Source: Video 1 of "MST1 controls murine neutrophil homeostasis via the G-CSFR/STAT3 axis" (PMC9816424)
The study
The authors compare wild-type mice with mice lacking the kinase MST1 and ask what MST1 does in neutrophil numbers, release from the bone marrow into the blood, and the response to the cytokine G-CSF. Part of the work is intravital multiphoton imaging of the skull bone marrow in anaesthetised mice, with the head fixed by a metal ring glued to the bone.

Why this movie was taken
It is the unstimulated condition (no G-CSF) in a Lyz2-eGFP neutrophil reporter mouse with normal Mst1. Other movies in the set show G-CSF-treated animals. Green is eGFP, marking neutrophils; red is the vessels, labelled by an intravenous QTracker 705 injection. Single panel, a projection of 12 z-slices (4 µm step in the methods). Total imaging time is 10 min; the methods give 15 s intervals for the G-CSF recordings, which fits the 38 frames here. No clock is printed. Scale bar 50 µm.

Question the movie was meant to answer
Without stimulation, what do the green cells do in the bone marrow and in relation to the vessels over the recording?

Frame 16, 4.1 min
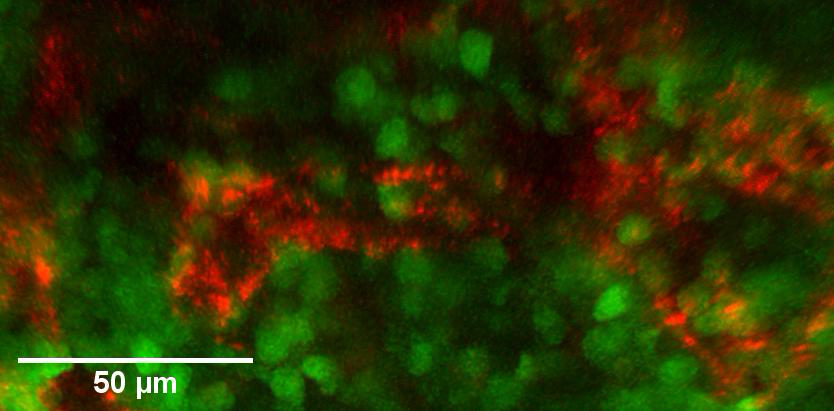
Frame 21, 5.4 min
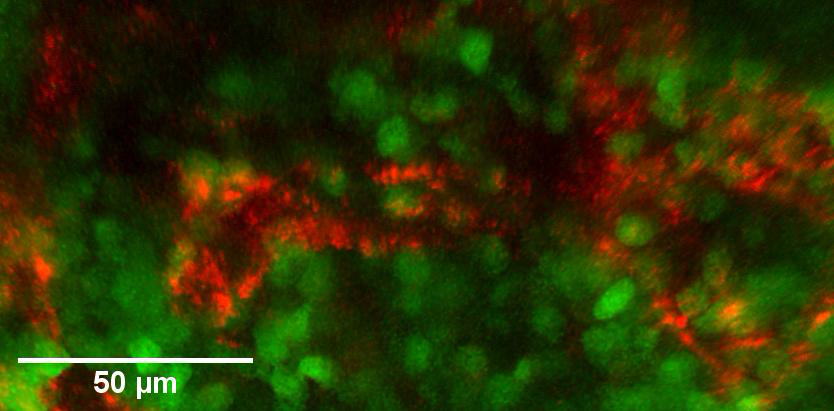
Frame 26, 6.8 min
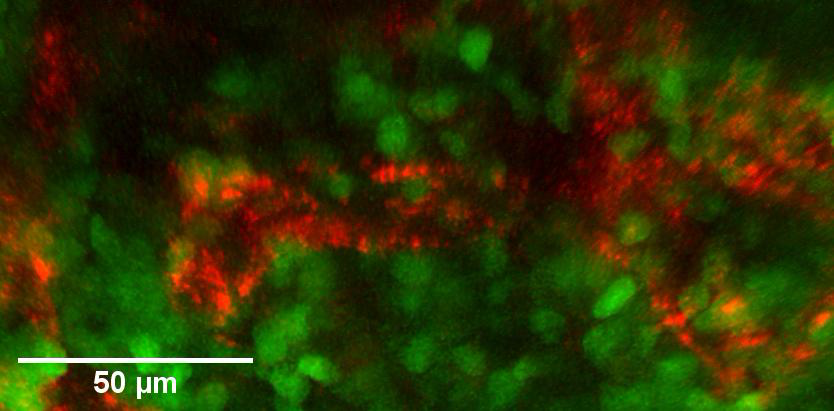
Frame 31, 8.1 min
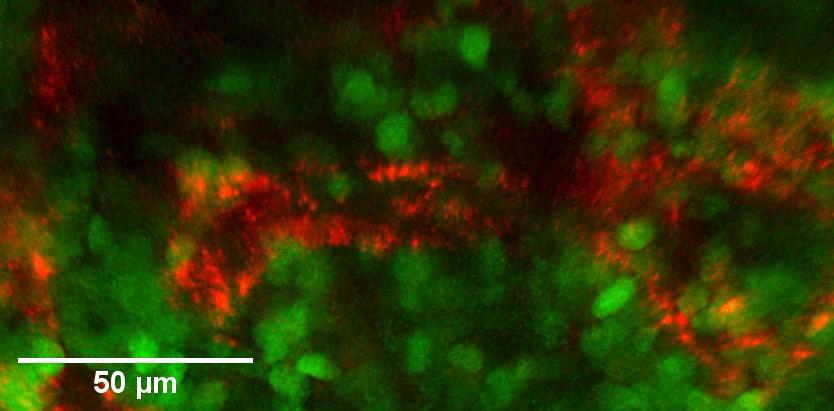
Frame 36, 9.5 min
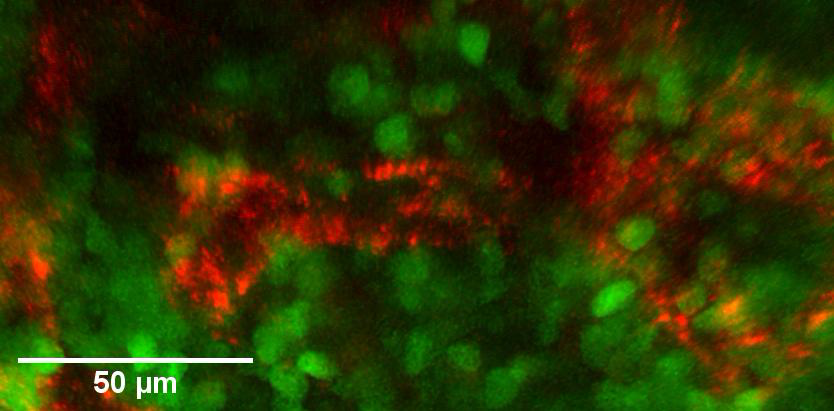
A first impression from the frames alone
One wall-associated cell shifts toward the lumen against the tissue drift: the best candidate here for a slow entry step. Seen: early on this cell is a poorly defined eGFP patch mixed with QTracker specks at the wall. Between about 5.7 and 6.8 min it moves roughly 2 µm toward the lumen, becomes a clearer round body, and then stays put to the end. By eye, the bright QTracker bar on the same wall drifts about 2 µm the other way over the movie, so the displacement relative to the vessel may be 3–4 µm, about half a cell diameter. The notes treat the raw shift as small and may understate it. Inference: this could be a resident neutrophil pushing into or through the wall and then arresting, a cell crawling on the luminal side, or an unrelated change in depth. No full crossing is seen.

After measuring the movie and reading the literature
One resting marrow cell shifts toward a vessel
In an untreated mouse, one of the faint green (neutrophil-reporter) marrow cells at a vessel wall makes a small late move toward the inside of the vessel and then stops; its earlier passage across the marked wall line may be one cell squeezing through or two overlapping cells, and the flattened movie cannot tell.

This rests on one cell in one unstimulated movie. The test that would settle it, the unprojected stack with an endothelial label, is not available, and my test for a single continuous track did not clearly pass.

The paper says no mobilisation could be perceived at rest. The first reader picked out a small green cell moving toward the lumen against the tissue drift. After removing the drift (2.4 µm for the wall bar), that is confirmed in direction and outcome. In the reader's window the cell moves 2.1 µm across the wall, somewhat less than the suggested 3-4 µm. It takes a last short step at 5.7-6.8 min and stays put afterwards. The last step is true movement: mixtures of fixed images do not reproduce it.

Looking further back, the signal begins 2.3 µm outside the wall-speck line and ends 3.5 µm inside, 5.8 µm in all, while the specks stay still. None of 31 continuous control tracks moved 5 µm, although 4 moved at least 3 µm, so modest motion is not unusual here. Other green cells come and go in the neighbouring channel, and our cell stops at the edge of that band.

The early passage across the line is the weak part. The brightest row jumps between frames 7 and 8, and the track fails the continuity filter that I applied to the controls. Green inside the line rises more than green outside falls, so the signal is not simply handed across. A mixture of an outer and an intermediate image fits these frames nearly as well as noise allows. One cell squeezing through, or a fading cell overlapping another at a different depth, would both look like this.

A third reading is a cell crawling over the outside of the tube, because twelve slices are flattened together. I give an entry step about 40%, crawling outside 30%, and early overlap of two cells 25%. The cell is dim and may be a monocyte. No cause was tested.

Neither G-CSF movie showed the same step where I looked. In Video 2 a cell seems to pass a wall the other way, from vessel to marrow, so a projected wall crossing does not by itself mean release into blood.

The paper plots entry only after G-CSF (Figure 2). A review already describes resting release as expected but rare and hard to capture. What remains is one possible example of a known process.

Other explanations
(1) Crawling over the roof or floor of the vessel, or under the endothelium, projected over the lumen (about 30%). For: no z information; it stays within 3.5 µm of the wall line and is not swept off for 3 min. Against: nothing decisive.
(2) Hand-over between cells at different depths in the early phase, followed by a real 1-2 µm move of the inner cell (about 25%). For: peak-row jump f7-8; green not conserved; a persistent dim outer patch; a mixture of the outer and intermediate images fits f7-13 with residuals of only 3.1-3.8 against about 2.2 at f1-4. Against: the simplest two-site version fails (residual 12-16 at f13-22), and rank-2/rank-3 errors (5.87/2.74) lie nearer a synthetic moving blob (6.21/3.37) than synthetic two-site (rank-2 1.54) or three-site (4.80/1.53) hand-over; but real static cells also give rank-2 2.4-4.2 and rank-3 2.1-3.7, so this test is weak.
(3) Drift, focus or registration error for the whole effect (about 5%). Against: the wall is locally static and the motion opposes the drift; a focus change could still contribute to the brightening.
Separate: the dim cell could be a Lyz2-low monocyte.

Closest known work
Nearest: PMC7683517 (opened), review: resting neutrophil mobilisation is 'a surprisingly rare event, difficult to capture' by marrow intravital imaging; about 30% of marrow neutrophils move at 1.5 µm/min at rest; transcellular crossing seen by EM. Same: rare resting entry and slow resting motion are expected. Left as new: at most one uncertain single-cell example with its time course.
PMC3625565 (opened): calvarial LysM-GFP imaging; a GFP-dim cell, possibly a monocyte, moves from marrow into a vessel. Differs: infused human MSCs and LPS.
PMC7363928 (opened): neutrophils in the calvarial sinus after lactate; stimulated.
PMC8202015 (opened): mobilisation with CXCL1 or AMD3100; stimulated.
Kohler 2011 (PMC3087483) could not be opened; known only through the review.

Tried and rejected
Drift as the whole cause: rejected. Two-site hand-over for the whole movement: rejected; hand-over for the early phase only: not rejected. My earlier statement that lost outer green matches gained inner green was wrong: the gain exceeds the loss. Elongation or a waist as proof of squeezing: not accepted. Template tracking of the cell in early frames hit the search limit (-14 px) and was discarded. A first registration script failed on a print error and was rerun.

